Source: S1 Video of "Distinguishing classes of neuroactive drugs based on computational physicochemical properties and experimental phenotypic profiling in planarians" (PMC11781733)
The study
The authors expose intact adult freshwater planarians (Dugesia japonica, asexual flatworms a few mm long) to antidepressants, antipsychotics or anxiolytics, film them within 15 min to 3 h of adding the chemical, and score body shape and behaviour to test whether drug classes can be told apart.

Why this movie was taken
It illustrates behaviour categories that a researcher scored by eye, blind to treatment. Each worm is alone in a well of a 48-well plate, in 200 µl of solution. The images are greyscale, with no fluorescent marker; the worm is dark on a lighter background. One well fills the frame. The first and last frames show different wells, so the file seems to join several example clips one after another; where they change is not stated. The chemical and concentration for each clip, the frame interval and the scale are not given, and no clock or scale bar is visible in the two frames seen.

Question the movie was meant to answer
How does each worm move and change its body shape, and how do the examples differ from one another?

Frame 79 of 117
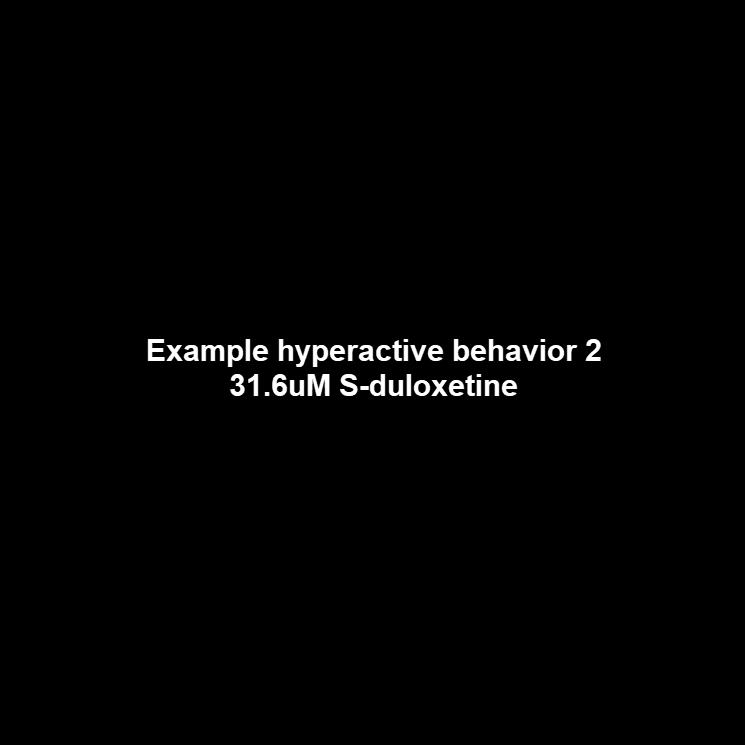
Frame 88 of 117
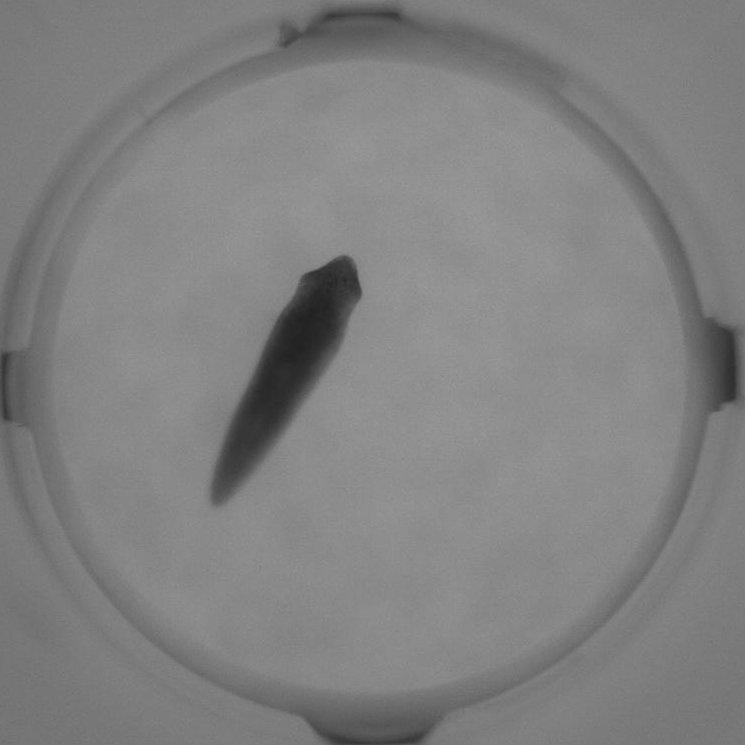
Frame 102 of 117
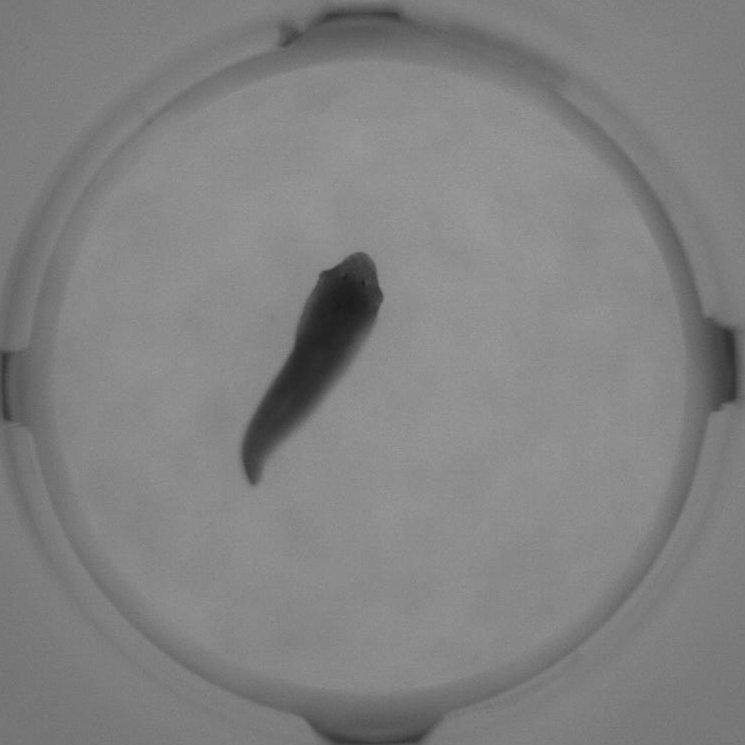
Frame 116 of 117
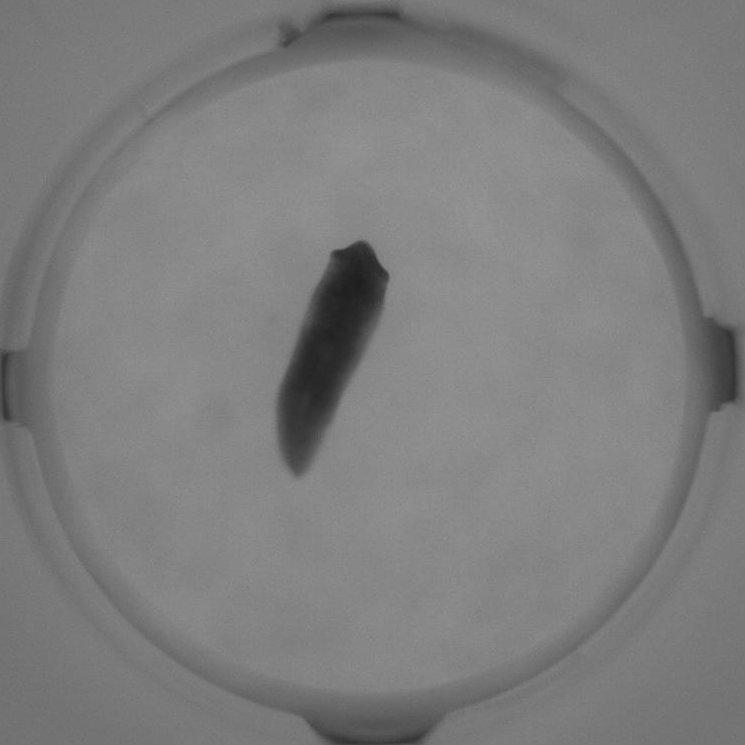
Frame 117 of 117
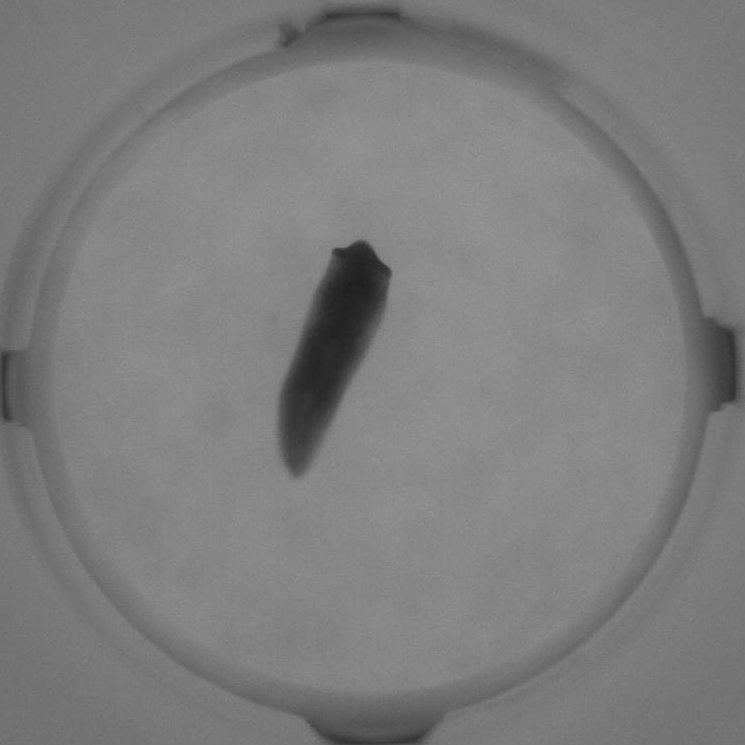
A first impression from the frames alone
The tail swings and gathers while the head stays near one spot, so the nodding head may be a pivot rather than a failed anchor. Frames: across the clip the head tip shifts by only a small fraction of a body length. The tail tip moves several times farther, drawing in, hooking, swinging across and turning the body axis by roughly ten to fifteen degrees. Even in the abrupt shortening (110-113) the tail moves more than the head. Inference: the notes blame poor head anchoring for the lack of progress, but a head that stays put while the rear wanders also fits a front end that is stuck or held, perhaps by mucus or adhesive secretion, with the nods as attempts to free it. The other reading is that cilia give no thrust and the rear simply has more freedom. The two predict different drug targets: adhesion and mucus, or ciliary drive.

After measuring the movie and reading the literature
Drugged flatworm's head moves; not a fixed pivot
In the single worm filmed at 31.6 µM duloxetine the tail ends up farther from its start than the head, but the head travels as long a path and is rarely the stillest part, so the film gives no support for a head stuck to the floor.

What cannot be tested comes first: one worm, one strong contraction, no side view, no mucus or cilia imaging, no replicate movie. What follows concerns movement, not cause.

A worm that makes no progress may be stuck at the front, may have lost ciliary drive, or may be pulling without a grip. The first reader saw the tail wander while the head stayed put and suggested a head held by adhesion.

Part of this is there. Drift is negligible and no frames are repeated. Between the first and last frames the head shifts 24 px and the tail 80-82 px, for a body length of 253 px. But the small head figure is largely cancellation. The head's path equals the tail's (ratio 1.04-1.08, interval spanning 1), and the tail makes the larger step in only 13-16 of 29 intervals. The stillest point lies at the head tip in 3-5 of 29 intervals.

In frames 98-110 the head goes forward, 37 px net. In 110-113 the body shortens abruptly: the head slides back, the tail comes forward, and the point that does not move is 40% of the way down the body, near its centre. A firmly glued head would itself be that point. The head also pitches repeatedly.

Some results go the other way. In steps that shorten the body, the head moves less than the tail in 6-7 of 8, and it is quiet in 113-117, so a weak, slipping grip survives. The tail's apparent steadiness in 98-110 is net only; its path is as long as the head's, so tail grip is not shown. Silhouette area changes by about a fifth or more, so pitch or flattening affects apparent length. Trunk attachment would give the same mid-body still point.

The ordinary explanation is hyperkinesis resembling a failed scrunch (about 55%). The review PMC9362985 already lists an unanchored nodding head and an unanchored twisting tail, and describes scrunching as an exchange of grip between head and tail. The source paper labels the clip hyperactive, includes head flailing and scrunching under hyperkinesis, and finds duloxetine reduces heat-induced scrunching. It finds no stickiness effect of duloxetine, with a white cell at 31.6 µM, in an assay where ethanol does raise stickiness. That test shakes the whole animal and could miss a weak local grip.

The firmly stuck head is disfavoured, not disproved. What remains new is a displacement measurement in one worm, of small interest until replicated.

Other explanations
1) Head firmly held by mucus/adhesion (about 8%). For: net head shift small (24 px); head quieter in 6-7 of 8 shortening steps and at 113-117. Against: head excursion 37 px out and 27 px back; still point of the one strong contraction is mid-body; head tip stillest in 3-5 of 29 intervals; duloxetine has no stickiness BMC up to 100 µM and the S7 cell STK_11 (31.6 µM) is white. Limit: the shaking assay tests the whole worm and cannot exclude weak local grip. 
2) Weak or intermittent head grip that slips (about 15%). For: the shortening-step count. Against: the mid-body node. This is the surviving form of the first reader's idea. 
3) Attachment at the trunk (about 12%). For: smallest path near 0.6 of body length and node at 0.40-0.50 in contraction. Against: any unanchored contraction has its node near the centre; mid-body drifts about 50 px over the clip. 
4) Loss of ciliary thrust alone (about 8%): fits the lack of progress, but cilia are not visible and active shortening is present; untested. 
5) Drift or splicing: excluded. Foreshortening from head pitch: contributes by an unknown amount; not excluded for the size of the tip movements.

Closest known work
Nearest: PMC9362985 (opened in passages), a review whose table lists 'Head is not anchored and nods' (HeadBop/head waving/headswing) and 'Tail is not anchored and twists' (TailTwist), and which describes scrunching as head anchored, contract, anchor switched to tail, elongate. Same: nodding head, twisting tail, contraction cycle. Differs: no duloxetine and no measured slip in the passages read. What is left as new: only a head/tail displacement measurement in one duloxetine worm. 
PMC6894859 (opened in passages): scrunching induced by TRP agonists in D. japonica with triangular mucus anchor points; anchoring is effective there. 
PMC9578561 (opened in passages): same screening platform; increased stickiness as a cholinergic effect, correlated with mucus secretion. 
PMC11094297 (not opened, abstract only). No other duloxetine-planarian paper appeared in searches.

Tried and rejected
Drift and splicing: none. Threshold dependence 90-110: counts and displacements stable. Edge sharpness as a height cue: head 14.9, tail about 7, but focal plane relative to the floor is unknown. Net displacement as sole measure: misleading, excursions cancel. My own first claim that the tail grips during 98-110: withdrawn, since tail path equals head path.

